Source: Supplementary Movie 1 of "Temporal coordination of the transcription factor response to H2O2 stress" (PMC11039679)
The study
The authors use live imaging and single-cell analysis of cultured human cells to ask which transcription factors respond to H2O2, at what dose and when. Two of them, FOXO1 and p53, are followed together in the same living cells.

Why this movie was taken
It is the example movie for the lowest of four single (bolus) H2O2 doses, 50 µM. The cells are MCF7 (human breast cancer line). FOXO1 is tagged with mVenus at its own gene; p53-mCherry is an added reporter. The line also carries H2B-ECFP for tracking nuclei, which is not shown. Both panels are grey-scale: FOXO1 left, p53 right, as labelled. FOXO1 shuttles between cytoplasm and nucleus, so it is read by its nuclear fraction; p53 is read by its nuclear brightness. Images were taken every 20 min; the printed clock runs from 00:00:00 to 24:00:00 (hours first). H2O2 was added at the 20-minute timepoint. No scale bar is given.

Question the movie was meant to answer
After a 50 µM dose of H2O2, do the location of FOXO1 and the nuclear level of p53 change over 24 h, and if so when and in which cells?

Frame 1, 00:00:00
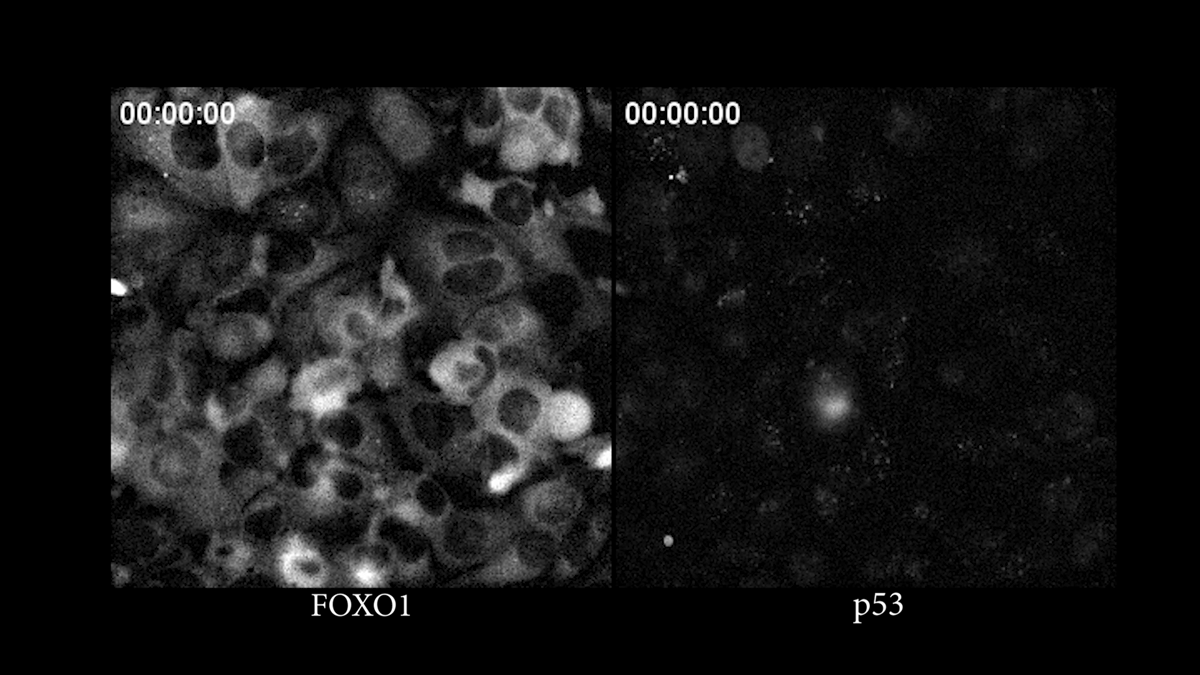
These MCF7 cells carry two stress-responsive transcription factors, and in this frame, 20 minutes before the H2O2 dose, both are largely at rest. From other work, growth-factor signalling through PI3K and AKT phosphorylates FOXO1, so 14-3-3 proteins hold it in the cytoplasm; MCF7 cells carry an activating PI3K mutation that favours this state. Peroxide can override it, for instance through JNK, and send FOXO1 into the nucleus. p53, wild-type in this line, is made continuously but destroyed by MDM2, until DNA damage signalling stabilises it and it builds up in the nucleus. The experiment asks whether 50 µM, which cells may clear quickly with peroxiredoxins, glutathione peroxidase and catalase, is enough to engage either factor.

Most cells exclude FOXO1 from the nucleus, which stands out as a dark oval in brighter cytoplasm; a few near the top show little contrast, so the baseline varies. Nuclear p53 is barely detectable except in one modestly bright nucleus, perhaps spontaneous damage. The p53-channel specks are not nuclear and are probably lysosomal or autofluorescent, and the hazy bright spot is ambiguous. One cell has a crescent nucleus pressed around a rounded neighbour, suggesting cell engulfment, and a bright, round cell may be mitotic or dying.

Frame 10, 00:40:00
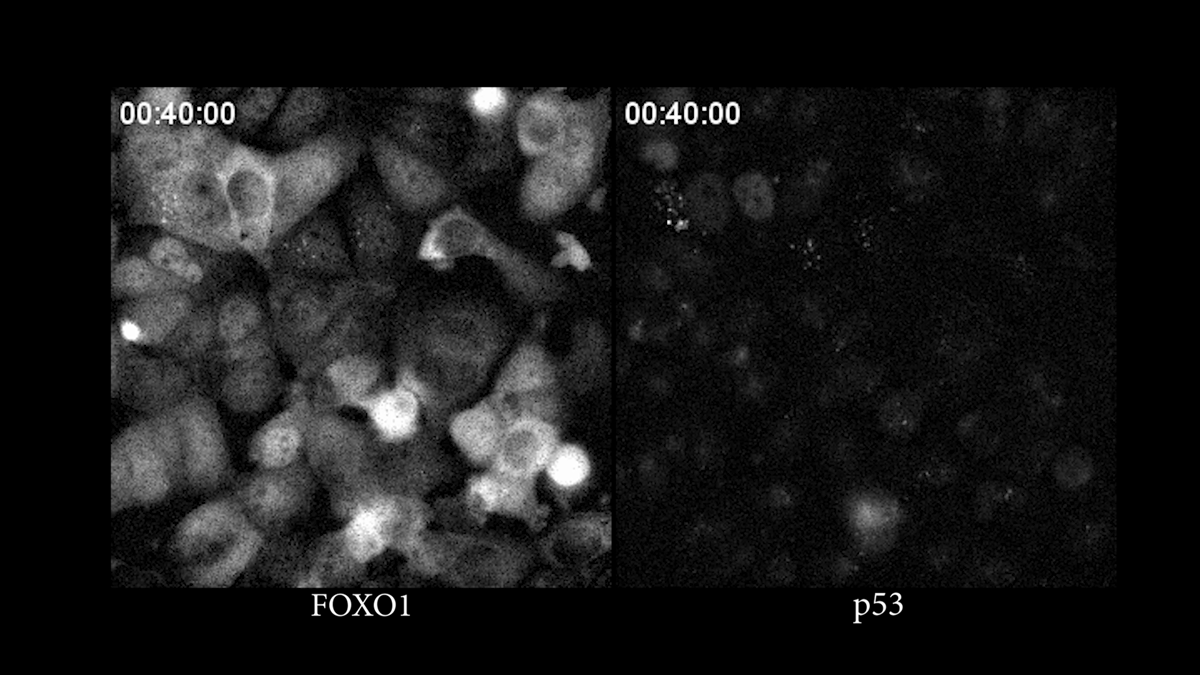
FOXO1 has entered nuclei across much of the field within 20 minutes of the peroxide dose, while p53 has not yet responded. Nuclei stayed mostly dark up to the 20-minute timepoint; now FOXO1 is nearly even across nucleus and cytoplasm in many cells, and a few nuclei towards the left outshine their cytoplasm and show dark nucleoli. The field has shifted, but defocus is an unlikely cause, because p53 still outlines the top-left nuclei crisply and small p53-channel specks stay sharp.

This speed suggests relocation of existing protein. In granulosa cells, peroxide activates JNK, which frees FOXO1 from 14-3-3 proteins [PMC5148000]; MST1 signalling, oxidised cysteines or slowed export could act instead. The movie cannot separate these, or an effect of adding medium. The response is uneven: in the top-left pair, one cell still excludes FOXO1 clearly beside a neighbour that has largely lost contrast.

Nuclear p53 remains faint, as expected if it needs time to accumulate. The hazy p53-channel spot drifts relative to the cells, so it is probably out-of-focus material rather than nuclear p53.

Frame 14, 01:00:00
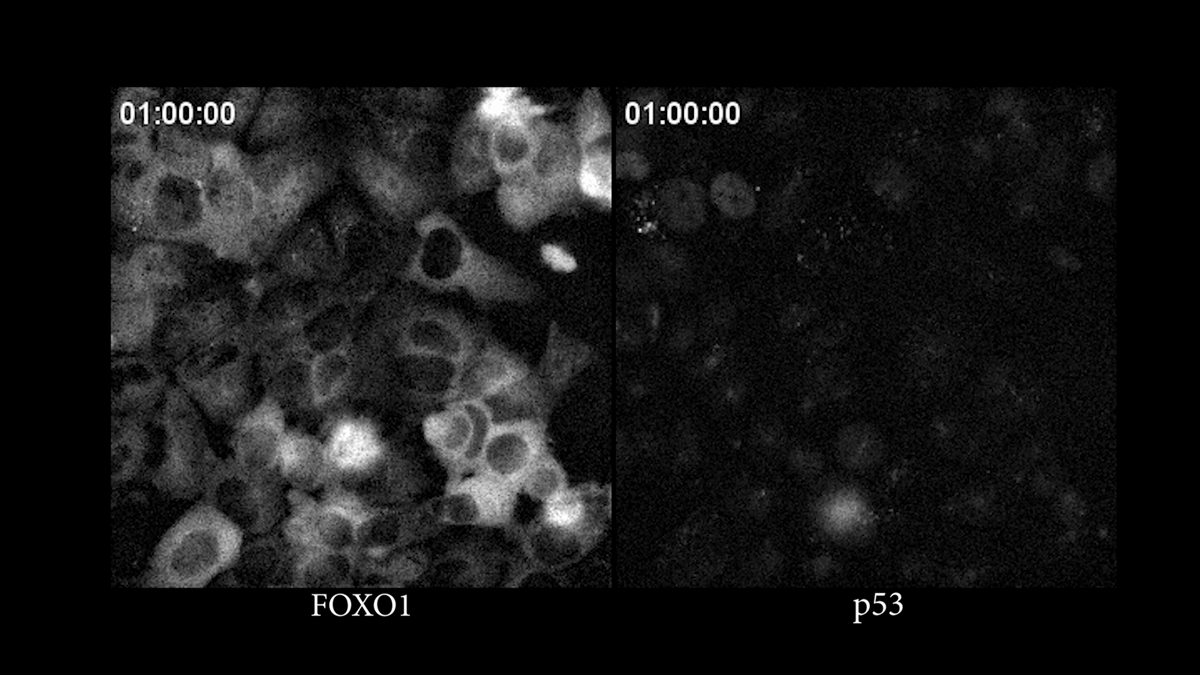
FOXO1 is mostly cytoplasmic again 40 minutes after the dose, so its nuclear entry was a short pulse. Nuclei that had nearly matched their cytoplasm now stand out dark, including the crescent nucleus and its rounded neighbour. Cells have probably cleared much of the peroxide, letting AKT phosphorylate FOXO1 again and CRM1 export it. Peroxide can also raise AKT activity by oxidising PTEN, which would speed the return.

Timing differs between neighbours. In the top-left pair, the cell that clearly excluded FOXO1 at 00:40:00 has now lost that contrast, while its neighbour's nucleus has darkened. Both nuclei stay sharply outlined by p53, and one focus change could not easily produce opposite shifts, so the first cell probably admits FOXO1 about 20 minutes later than the second. Unequal peroxide clearance or kinase activity could set such delays.

p53 shows no general rise; the few visible nuclei, including that pair, were already visible, so there is no clear stabilisation yet.

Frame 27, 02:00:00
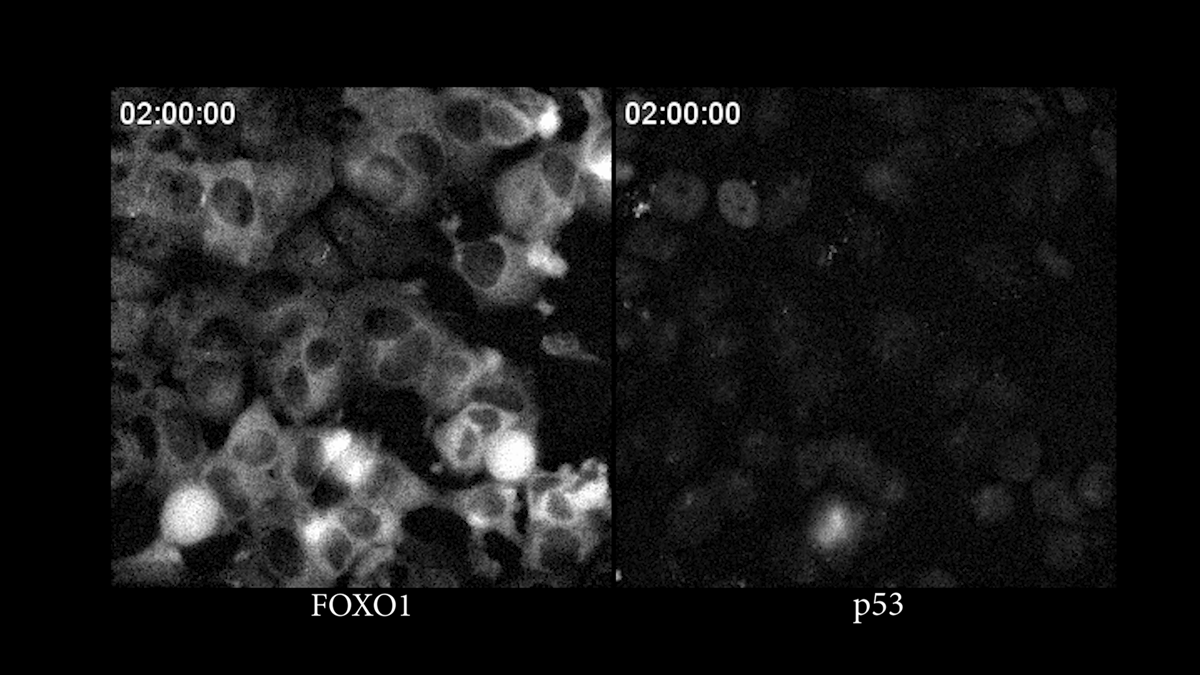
FOXO1 stays mainly cytoplasmic through this hour, so any early nuclear entry has not been sustained; most nuclei remain darker than their cytoplasm. In the top-left pair, the cell that had lost contrast excludes FOXO1 clearly again by 01:40:00 and still does, suggesting that cells recover on individual schedules, probably as AKT phosphorylation and export regain control.

Two cells that had distinct nuclei, one at lower left and one beside the crescent cell, rounded up by 01:20:00 and have stayed smooth and evenly bright. They are probably entering mitosis, when nuclear envelope breakdown would mix FOXO1 through the cell; early death is possible, since neither has divided yet. Their uniform signal should not be read as nuclear entry.

The crescent nucleus has become more compact, favouring reversible squeezing by its neighbour over the engulfment I suggested.

p53 is faintly visible in a few more nuclei, especially at lower right. This may be early stabilisation, but the rise is small and focus could contribute.

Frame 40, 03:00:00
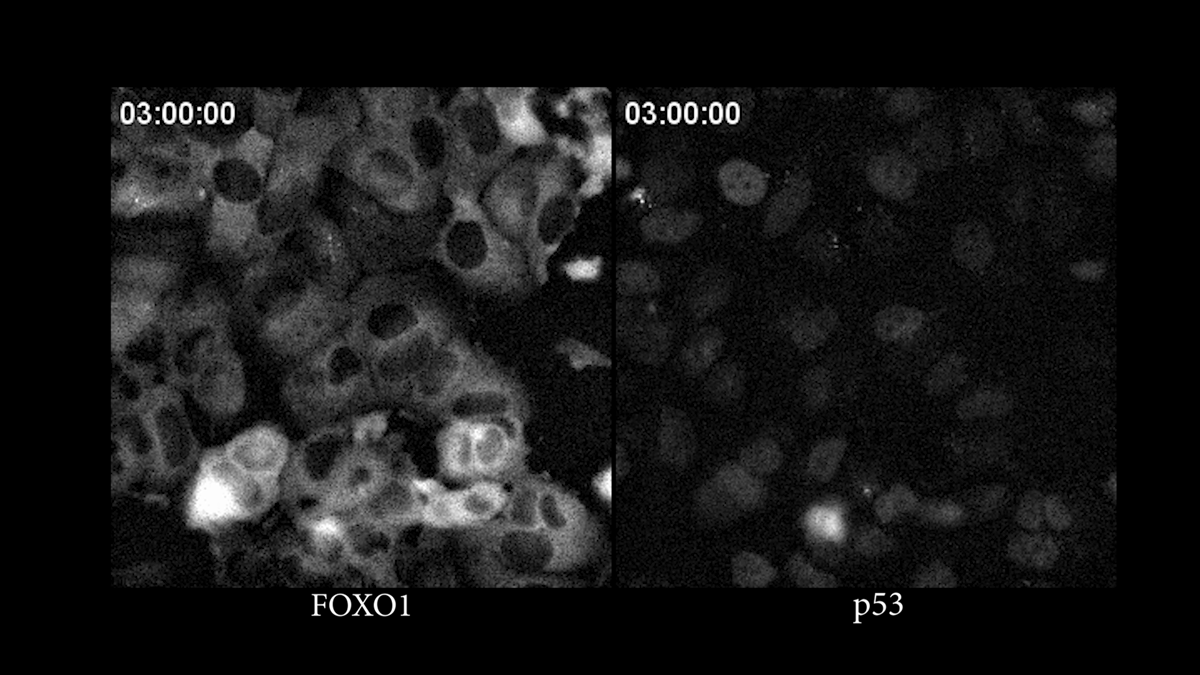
P53 is now beginning to build up in nuclei across the field. Since 02:00:00, many nuclei that were nearly lost in the background have gradually become faint but distinct ovals. The nucleus that was already brightest has changed much less, which argues against a general gain in signal, though sharper focus may add to the contrast. This supports the tentative rise in my last note. A delay of over two hours fits p53 protein accumulating after MDM2 control weakens, probably through ATM/Chk2 signalling from oxidative DNA damage, which the movie does not measure.

FOXO1 remains mostly cytoplasmic and many nuclei are strongly dark, so p53 can rise without sustained FOXO1 entry. The brightest p53 nucleus belongs to the top-left cell that clearly excludes FOXO1.

The rounded cell beside the crescent pair is gone by 02:40:00, and a cell with a distinct nucleus lies there. It has probably left mitosis, but I cannot trace two daughters. The lower-left one remains bright, so delayed mitosis or death is possible.

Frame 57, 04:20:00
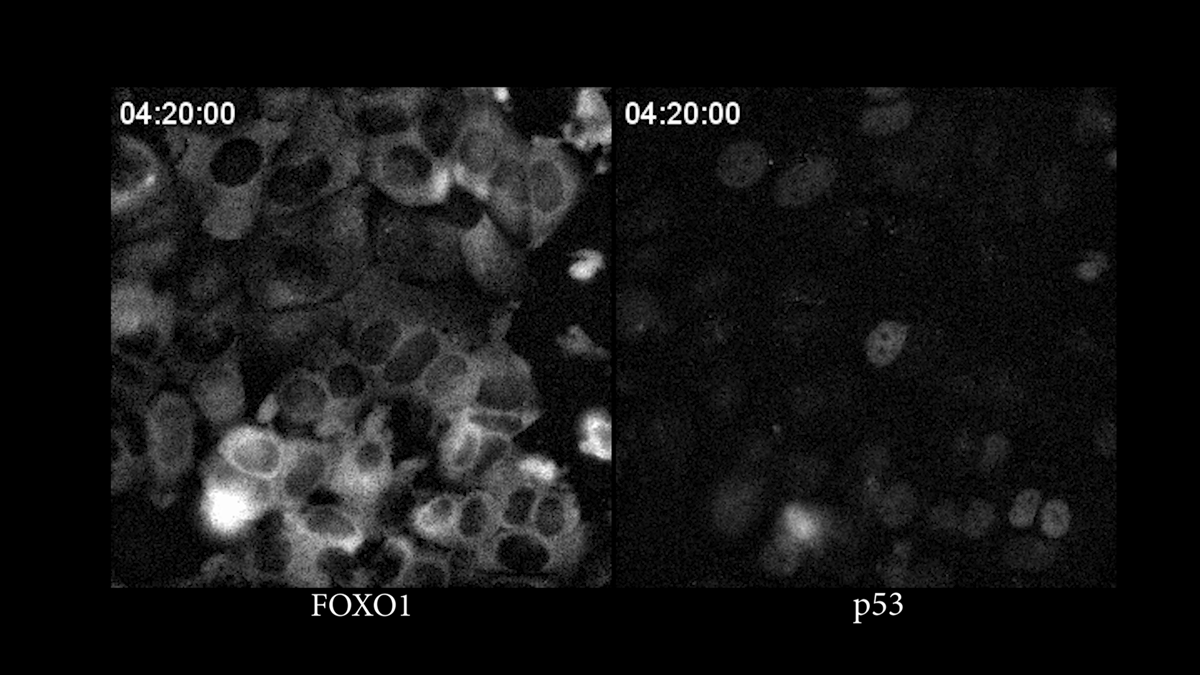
P53 is now diverging between cells: the faint rise across the field peaked around 03:00:00–03:20:00 and most nuclei have sunk back. Roughly half of the nuclei detectable at that peak are lost by 04:20:00, while nuclei outlined by FOXO1 stay about as sharp, so focus is an unlikely cause. A central nucleus keeps brightening instead, and an adjacent pair at lower right, perhaps sisters, has brightened progressively from 03:20:00. The top-left cell's p53 has fallen to about half of its 03:20:00 level.

In other work, p53 induces MDM2, and MCF7 cells with DNA damage raise p53 in discrete pulses whose number varies between cells [PMC3906995]. The cells that dimmed are probably past a small first pulse, while the brighter ones may carry more damage or be on a later schedule.

FOXO1 stays mainly cytoplasmic, even in the p53-bright pair, so p53 accumulation there does not require visible nuclear FOXO1. The lower-left rounded cell has not visibly divided after about three hours, making mitotic delay or death more likely.

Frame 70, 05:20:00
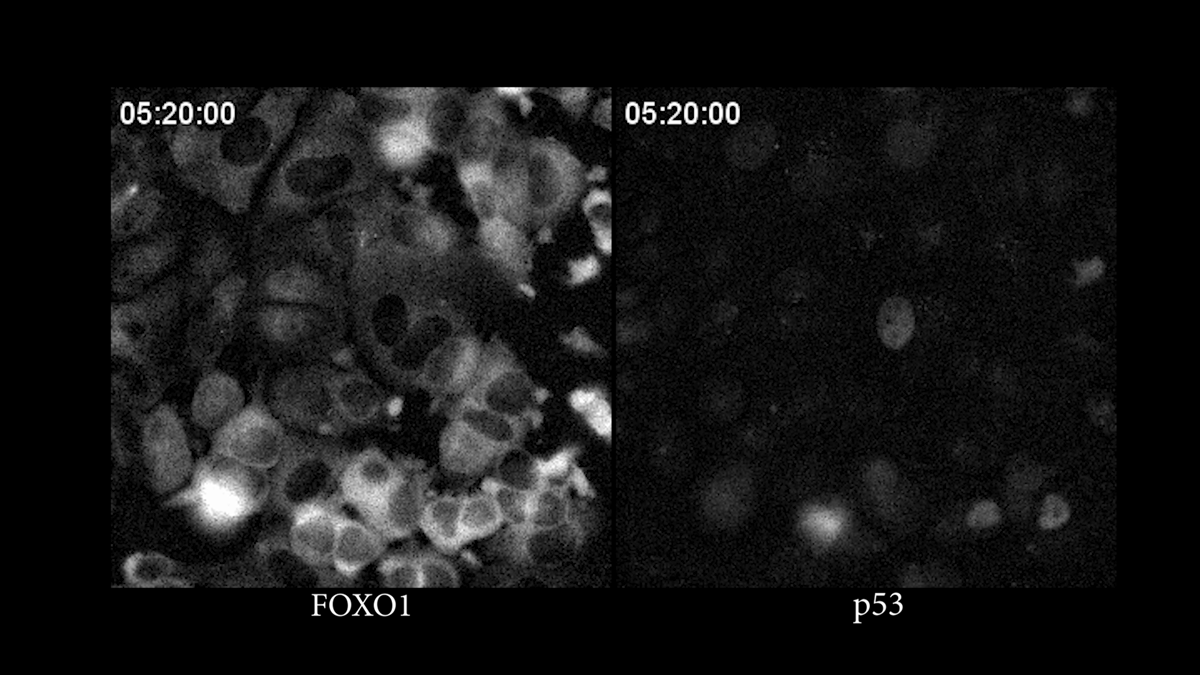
P53 is now following separate schedules even in adjacent cells. In the lower-right pair, one nucleus has faded to near background, mainly after 04:40:00, while the other stays bright and a third nucleus just beside them has risen. The fading nucleus was still well outlined by FOXO1 at 05:00:00, so focus alone is unlikely. Fading this fast fits renewed MDM2-driven destruction, since unprotected p53 survives only tens of minutes in other work. The top-left pair has also continued to dim, although both nuclei remain sharp in FOXO1. The central nucleus has kept its p53 for another hour, perhaps because its damage signal persists.

FOXO1 shows no return to nuclei across the population. The cell where p53 has risen has gained nuclear FOXO1 signal, but its cytoplasm brightened too, so this may reflect cell shape.

A top-centre cell with a clear nucleus rounded up by 04:40:00, probably entering mitosis. The lower-left round cell remains undivided after about four hours, further favouring arrest or death.

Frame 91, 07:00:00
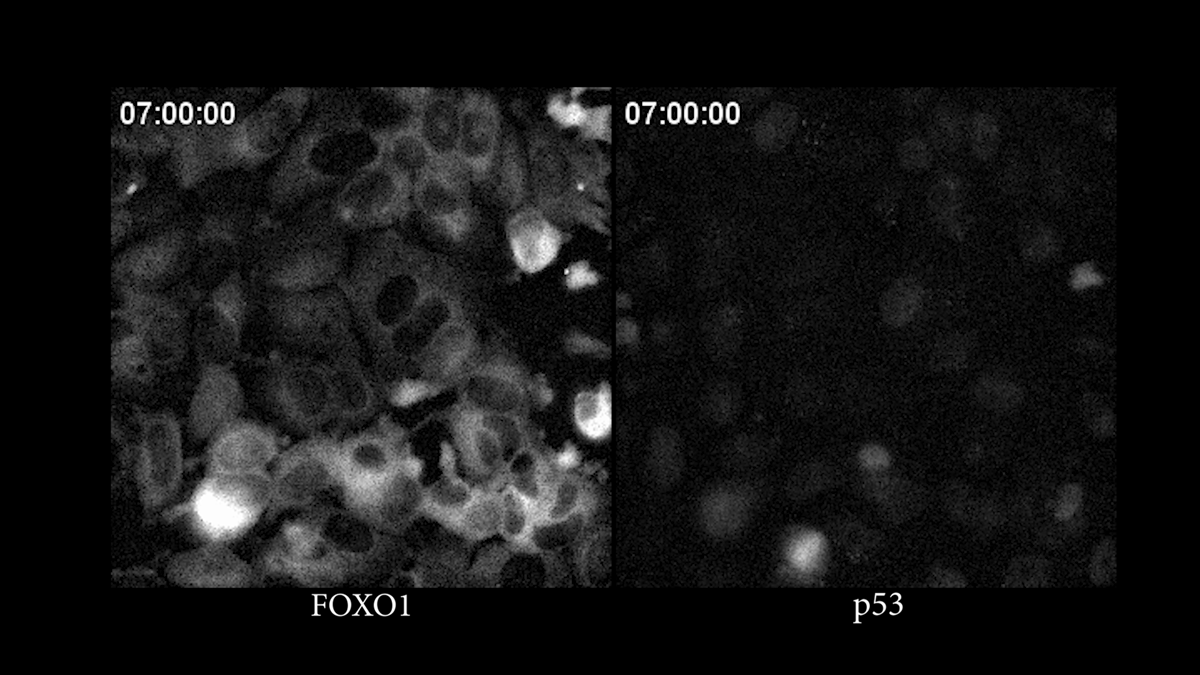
The nucleus that held p53 longest is now losing it. The central nucleus stayed bright until 05:40:00, then dimmed steadily to about half by 07:00:00, while FOXO1 still outlined it sharply, so focus is an unlikely cause. Its damage signal has probably subsided, letting MDM2 degrade p53 again. Its close neighbour, which seems to share the same cytoplasm, stayed p53-poor throughout; they may be two cells with an unresolved border, or unequal nuclei in one cell.

The lower-right nuclei have also dimmed, but p53 has become more distinct in a lower-central cell since about 06:00:00, despite clear FOXO1 exclusion.

The top-centre rounded cell has probably divided: by 06:00:00 two small cells with ring-like FOXO1 and small nuclei lie where it was, a little over an hour after it rounded. The lower-left round cell still has not divided, and p53-channel signal through it has grown to more than twice its 01:20:00 level. Bleed-through from its saturated FOXO1 may contribute, but other equally FOXO1-bright round cells show less, so p53 probably accumulates during this delayed mitosis. FOXO1 elsewhere remains mainly cytoplasmic.

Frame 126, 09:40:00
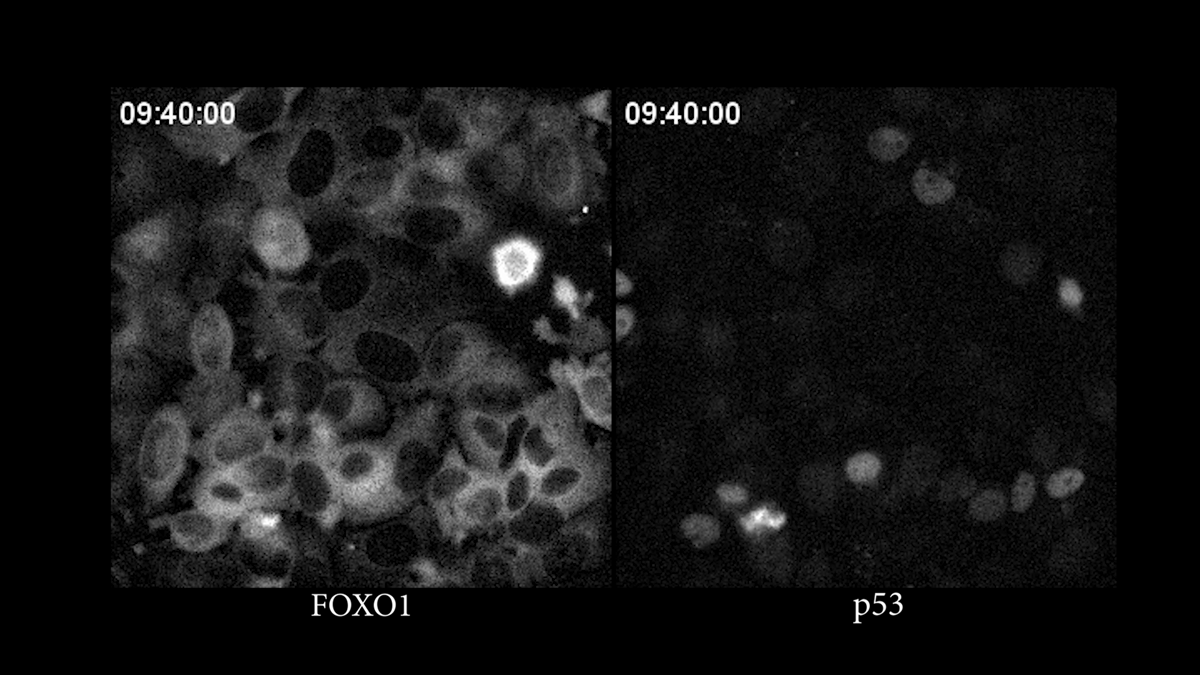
P53 is now rising in a second, sparser wave while most cells keep it low. Two nuclei near the top brighten together from about 08:00:00; they trace back to the two small cells that replaced the top-centre rounded cell, so they are probably sisters that inherited the same damage or p53 history. At lower right, the bright member of the 04:20:00 pair dipped by about a third near 07:20:00 and is bright again by 09:20:00, a return after about four hours that resembles MCF7 p53 pulses. The lower-central nucleus climbs without a dip, which looks like sustained accumulation. Many nuclei sharply outlined by FOXO1 remain p53-poor.

The lower-left rounded cell leaves its arrest after more than six hours. Its p53 haze splits into two lobes between 08:00:00 and 08:40:00, and two small flattened cells with p53-positive nuclei follow, so it was probably a delayed mitosis rather than death. In other work, prolonged mitosis activates p53 through 53BP1 and USP28 [PMC4946878].

FOXO1 remains mainly cytoplasmic. An upper-left cell has newly rounded. The hazy p53-channel spot beside the new daughters is now an irregular clump, consistent with dead-cell debris.

